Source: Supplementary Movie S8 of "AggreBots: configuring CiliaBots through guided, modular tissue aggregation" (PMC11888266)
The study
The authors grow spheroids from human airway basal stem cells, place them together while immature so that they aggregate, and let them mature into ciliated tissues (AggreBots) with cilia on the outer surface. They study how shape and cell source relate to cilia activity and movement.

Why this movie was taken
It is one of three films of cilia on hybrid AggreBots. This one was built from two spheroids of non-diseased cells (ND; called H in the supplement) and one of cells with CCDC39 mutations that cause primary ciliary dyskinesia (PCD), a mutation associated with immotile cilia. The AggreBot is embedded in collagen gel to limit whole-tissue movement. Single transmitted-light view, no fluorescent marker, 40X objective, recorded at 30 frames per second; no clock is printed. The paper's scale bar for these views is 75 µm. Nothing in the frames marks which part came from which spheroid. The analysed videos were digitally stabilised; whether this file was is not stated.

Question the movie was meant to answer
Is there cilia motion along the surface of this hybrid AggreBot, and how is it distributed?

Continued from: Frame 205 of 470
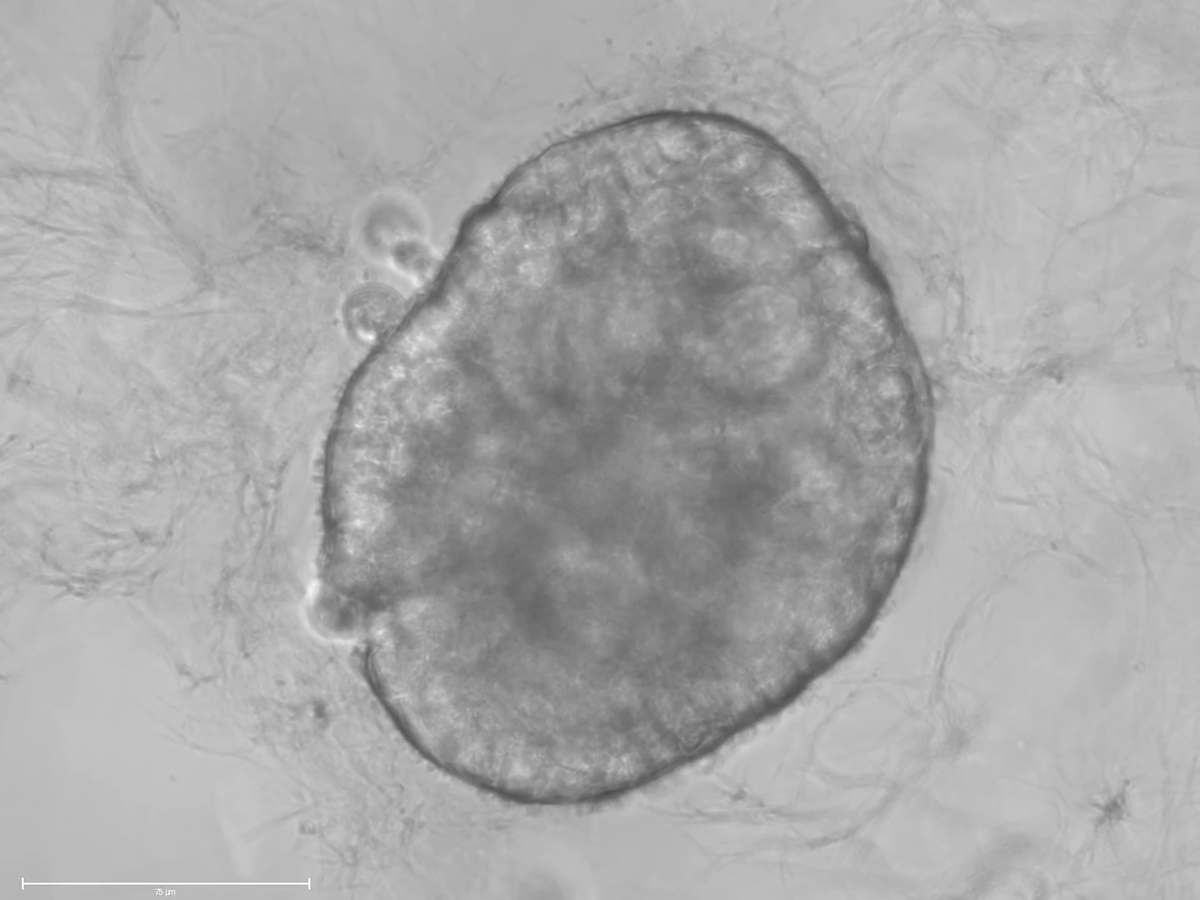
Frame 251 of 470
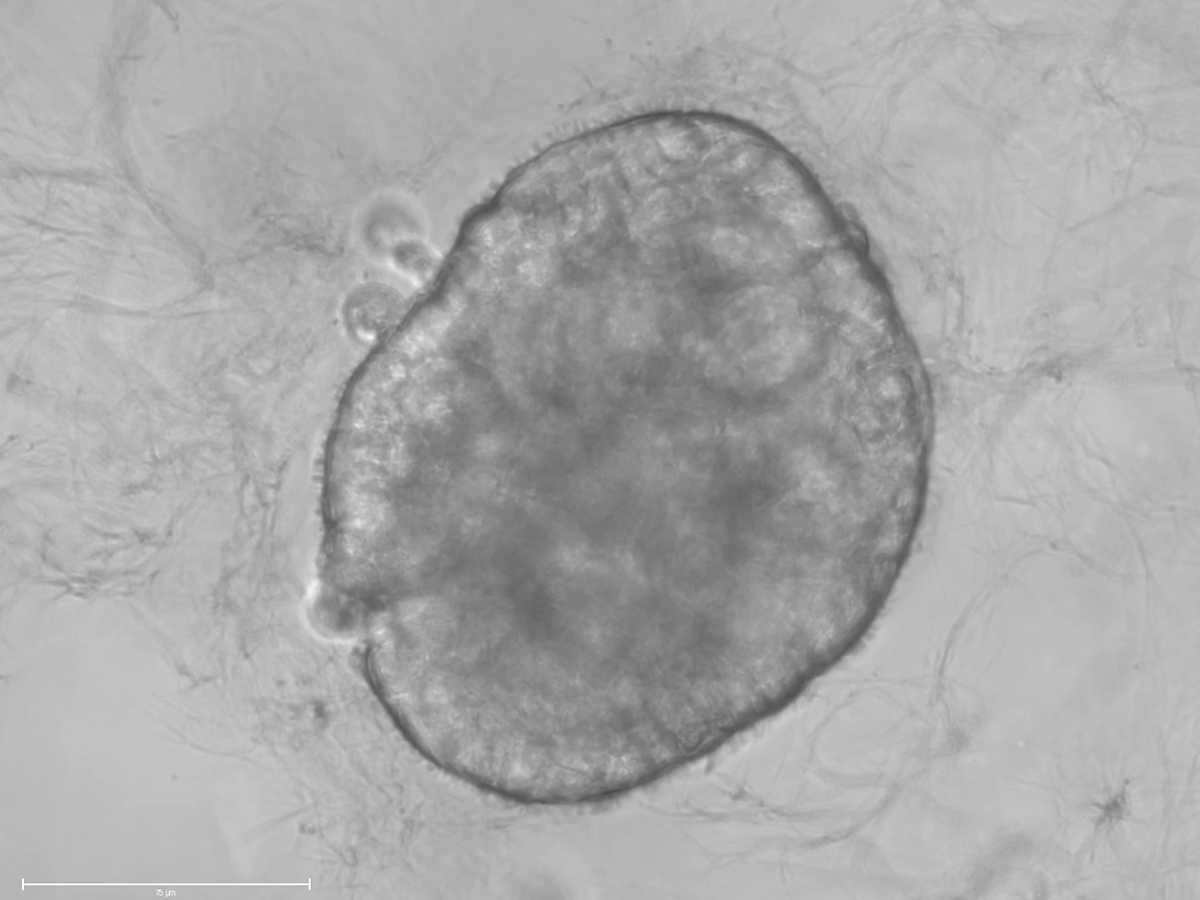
The AggreBot keeps the same activity going for another 1.5 s, about 8.3 s in all, with no start, stop or spread. Rooted tufts sweep along the upper, top and lower edges and beside the ringed cluster, and the curved streaks inside the pale patch rearrange within a fixed rim. A source this steady fits dynein-driven cilia.

ND cells are the likeliest source of the beating edge, but motion alone does not settle genotype. In other patients' airway cells, CCDC39-mutant cilia retain outer dynein arms and can make stiff, rapid, low-amplitude movements (PMC11274998). The beating tufts here do not look like that: their strokes are wide and slow. The projections on the notched flank show neither full strokes nor an obvious flicker, so if they are CCDC39-mutant cilia they are close to immotile. Very small flickers would be below what this view can resolve, and motion too fast for 30 images per second could blur away.

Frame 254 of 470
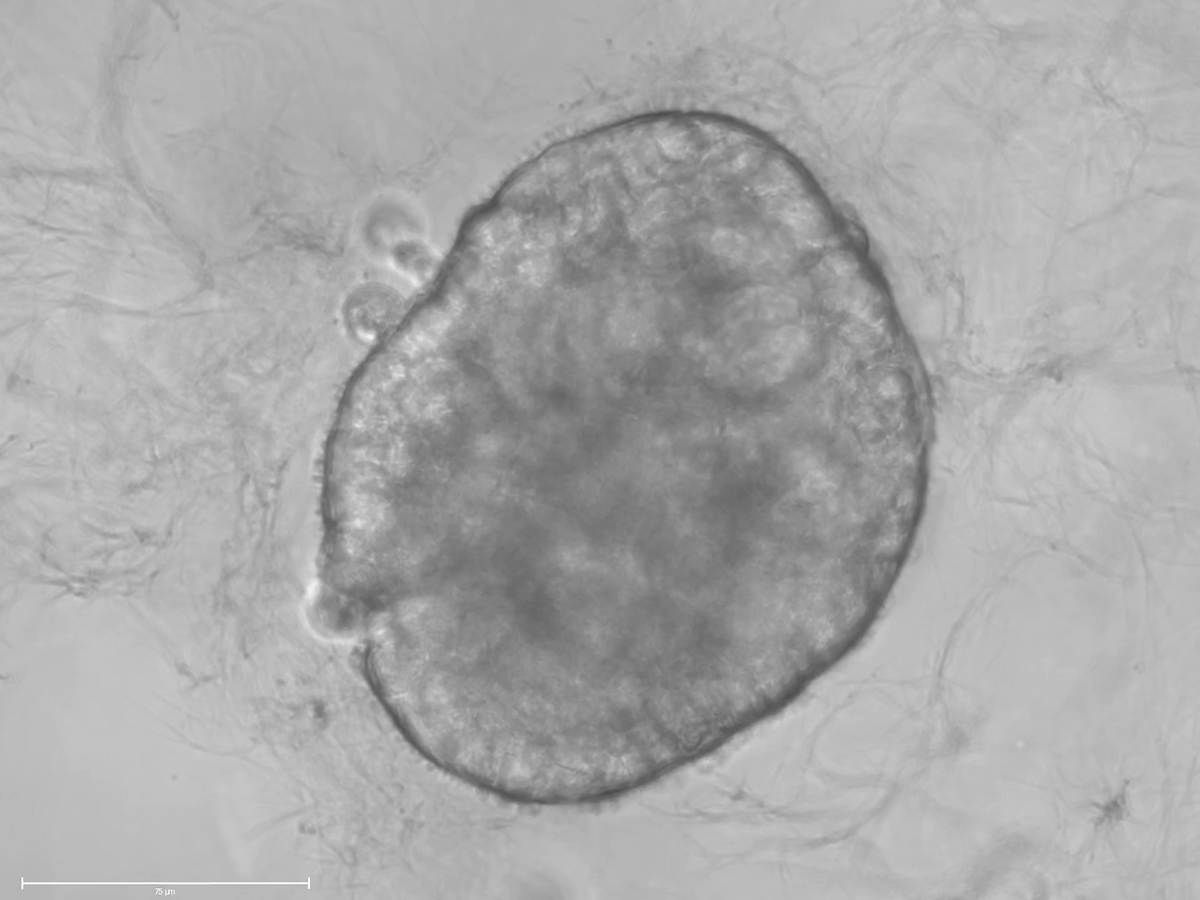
The AggreBot's surface cilia again change from one 33-ms image to the next, more than 3 s after the last interval resolved this finely, so fast beating is a continuing state. Along the upper edge and top of the body, tufts a few micrometres tall alter their lean and outline over 0.1 s, and the fringes beside the ringed cluster and along the lower flank change with them. Small shifts of the whole image, about 0.3 µm judged by the scale bar, cannot account for this, because the notched flank, with an equally sharp edge, changes only about a fifth as much once such shifts are removed.

Inside the pale rounded patch, curved streaks blur, then re-form as differently placed bands, and the dimmer area deeper in changes about as strongly. Both fit cilia part-way through a stroke, since 0.1 s is a little under half a cycle at four to five beats per second.

The difference between beating and still flanks is a property of the tissue, although genotype remains only one possible reason for it.

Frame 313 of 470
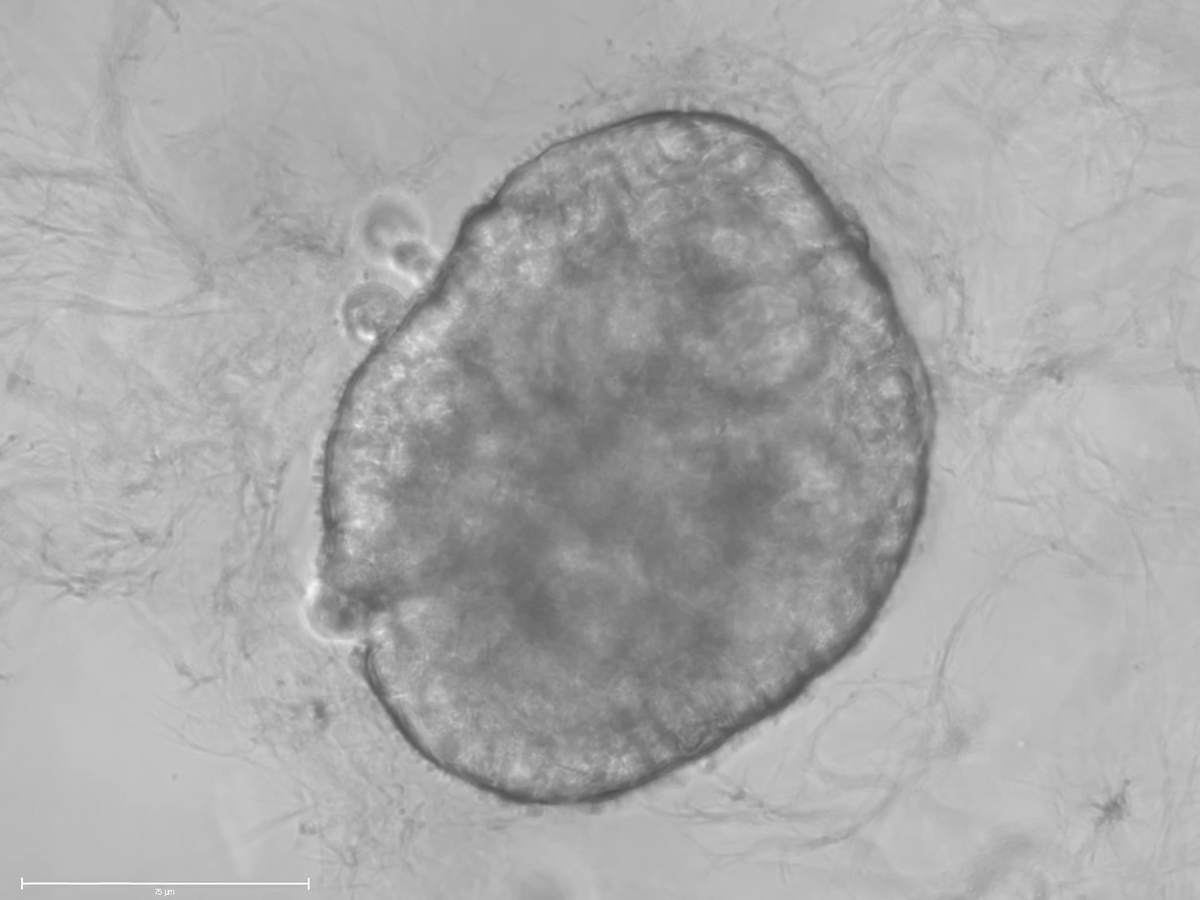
The AggreBot maintains its beating for another 2 s, about 10.4 s in all, with no pause or decline. Two sites away from the edge now stand out beside the surface tufts. Inside the pale rounded patch, and in the broader, dimmer area deeper in, the texture becomes most unlike itself after about 0.13 s and partly returns by about 0.27 s, a rhythm near four cycles per second. The tissue between them is nearly still, so the dimmer area is a second motile site rather than a reflection of general jostling. Its softness suggests that its cilia lie above or below the focal plane, either on the outer surface or around another cavity.

Rhythmic return also makes debris or fluid stirred in a cavity a weaker explanation, because passively carried material need not return with each beat.

On the outer surface, tufts at the top of the body and along the lower flank hold to about four to five beats per second, and the notched flank stays quiet. Beating and still stretches have kept the same boundaries throughout.

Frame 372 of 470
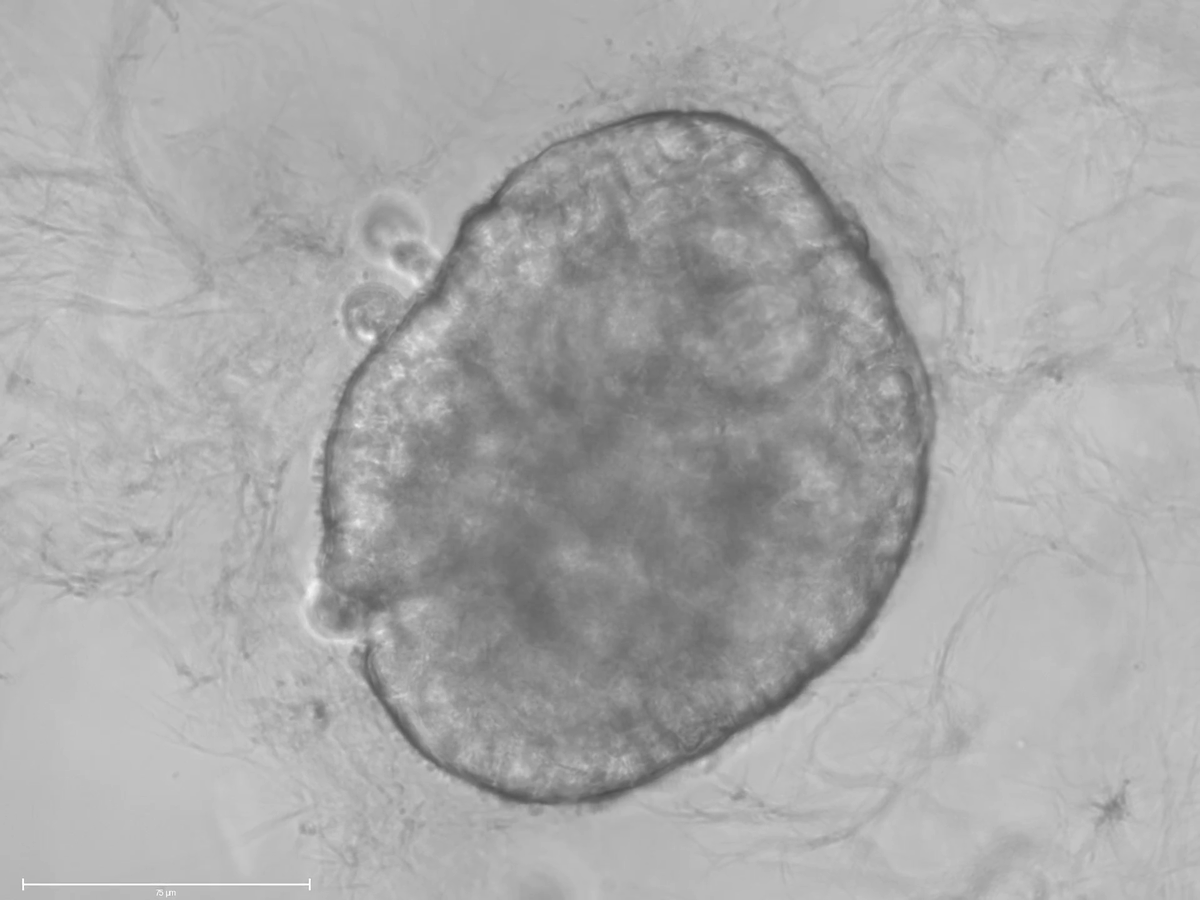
The AggreBot sustains its beating for another 2 s, about 12.4 s in all, and its lower flank is among the most active parts of the surface. Radial striations just inside that edge suggest columnar epithelial cells, and the fuzzy fringe outside them, reaching roughly 5 µm, sweeps and reshapes in place about three to five times per second at most sites examined. This is what tall ciliated cells seen side-on should show. Nearby collagen strands do not sway with comparable amplitude, so the cilia bend against their surroundings rather than being carried by the gel.

The activity fades where the lower edge turns toward the notch and is absent along the notched flank, including both sides of the notch. The notch itself is therefore not the border between beating and still epithelium, which weakens the idea that it marks the seam between ND and PCD spheroids.

The pale patch and the dimmer area deeper in keep their rhythm near four cycles per second. Tufts that are present but still fit CCDC39-mutant cells, which would build cilia, without proving it.

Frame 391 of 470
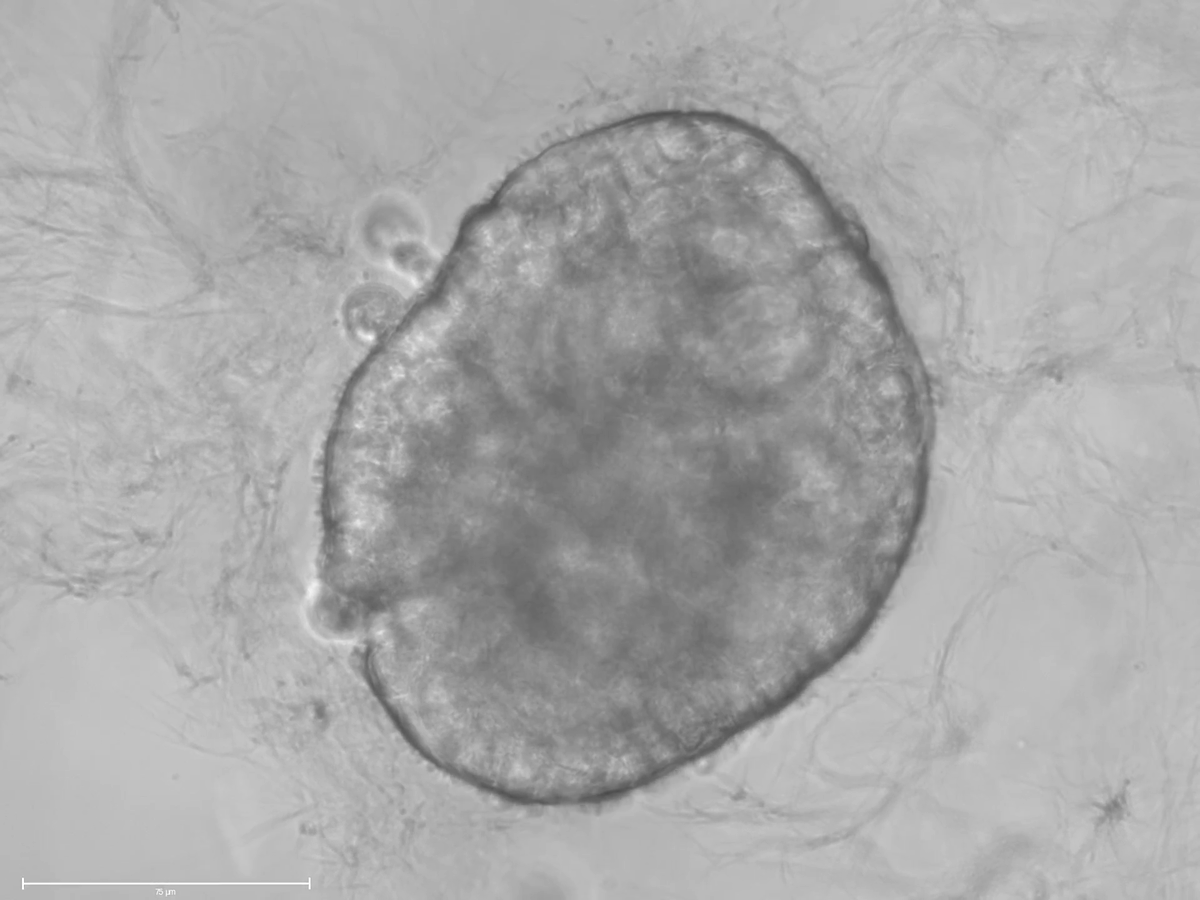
The AggreBot sustains its fast activity for another 0.6 s, about 13 s in all, with no start, stop or spread. Samples roughly 0.1 s apart catch tufts at the top of the body and on the upper flank in different postures, as expected when that spacing is close to half a cycle at four to five beats per second. The pale rounded patch and the dimmer area deeper in change in the same way, while the dense middle of the body does not.

A tissue jostled as a whole would show its strongest changes wherever contrast is sharpest. Instead the changes lie just outside the cell border, in the few micrometres occupied by cilia, and not on the border itself. That position supports bending of the cilia rather than movement of the epithelium beneath them.

The notched flank again shows only the slight motion shared by the whole view. Its projections keep their shape, so the quiet stretch is best read as still or barely moving cilia, with CCDC39-mutant cells a plausible but unmarked owner.

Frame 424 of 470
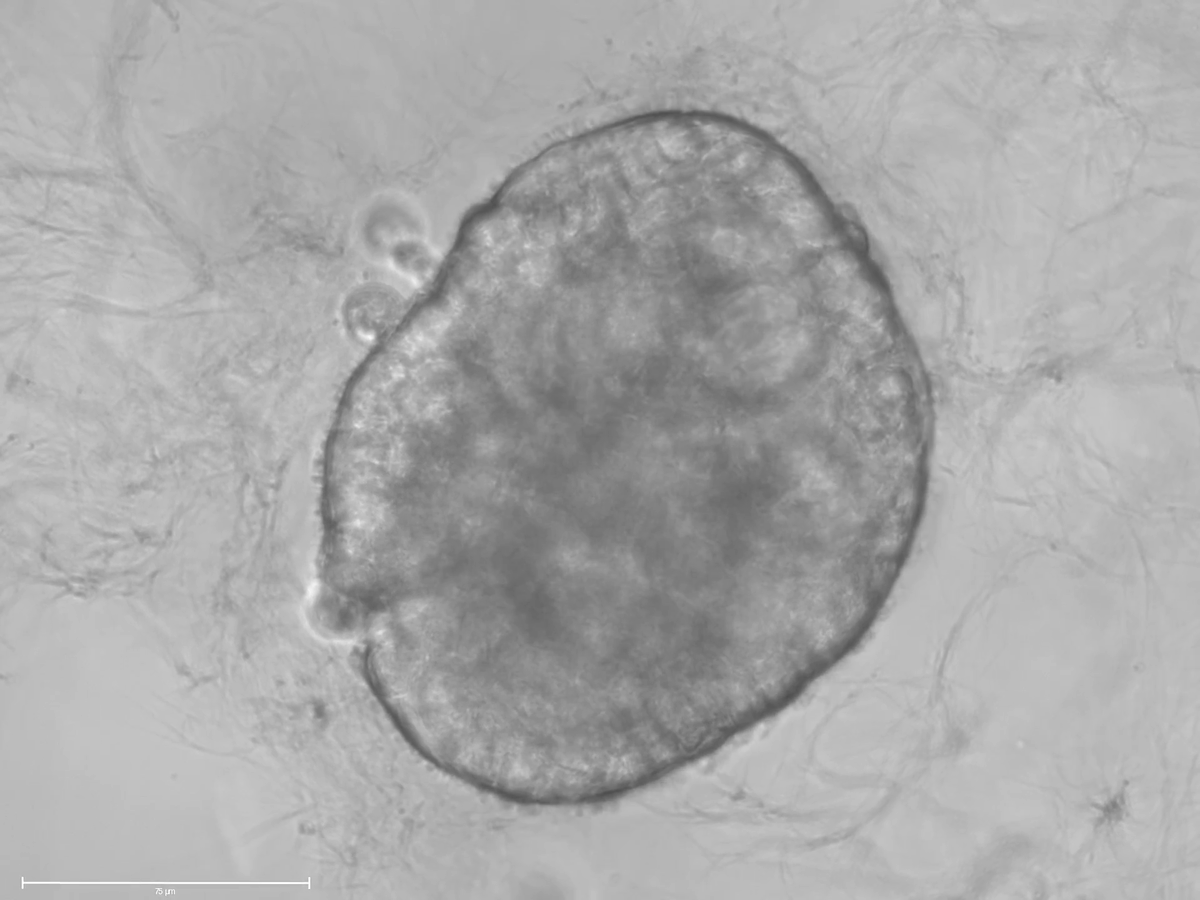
The AggreBot continues beating for another 1.1 s, about 14 s in all, with no start, stop or spread. Surface tufts from the upper flank round to the lower flank keep sweeping, and the notched flank keeps still.

In other airway organoids, cilia enclosed in a lumen can sweep mucus or shed debris around it. No particle can be followed circling within the pale patch, and its streaks instead go through reversals that partly repeat about every quarter second. Both points favour the cilia themselves over stirred debris as the source of the changing texture. They do not show whether those cilia face a cavity or the outside, because clear fluid would carry no visible tracer.

The ringed cluster keeps its form but changes more slowly, near three cycles per second, different from the patch. The two are therefore not being shaken by one common source. Separate groups of cells beating at their own rates, each moving the tissue around them slightly, would explain this.

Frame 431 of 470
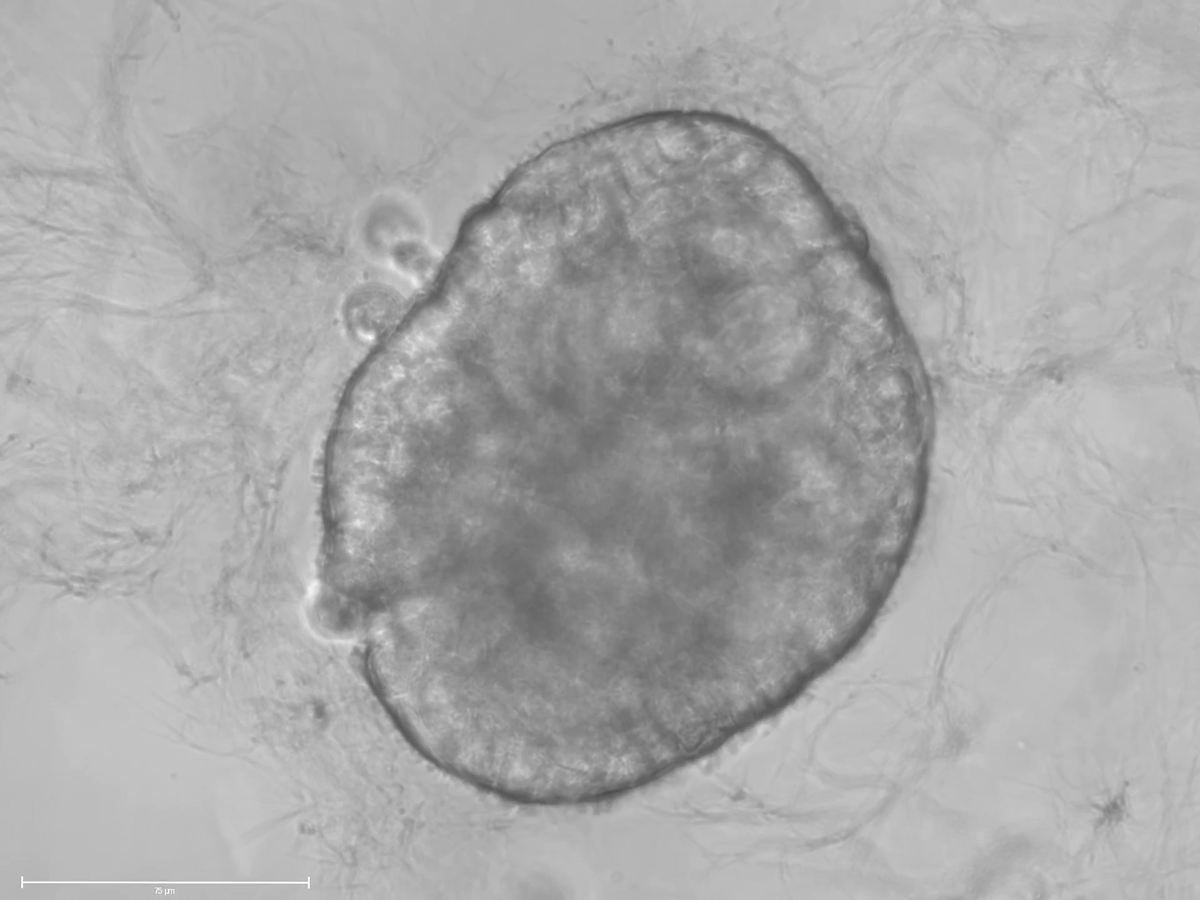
The AggreBot's surface cilia can be followed through most of a single beat in this 0.23 s. Near the top of the body, a tuft stands clear of the edge at the start, then drops out of view against it and stays low for several images. At about four beats per second this is close to one full cycle, and the long inconspicuous phase could be a recovery stroke or a swing out of the focal plane. Tufts on the upper flank and beside the ringed cluster reshape over the same images at different moments.

Three short projections on the notched flank keep the same shape and spacing in every image. Cilia filmed side-on at the same moment, on the same body, thus either sweep through wide strokes or hardly move.

Inside the pale rounded patch, oblique streaks and curved bands sharpen, soften and shift within a rim that stays put, and no particle can be traced around it. No common wave runs along the edge, so neighbouring cells are probably out of phase. The position of the CCDC39-mutant cells is still unmarked.

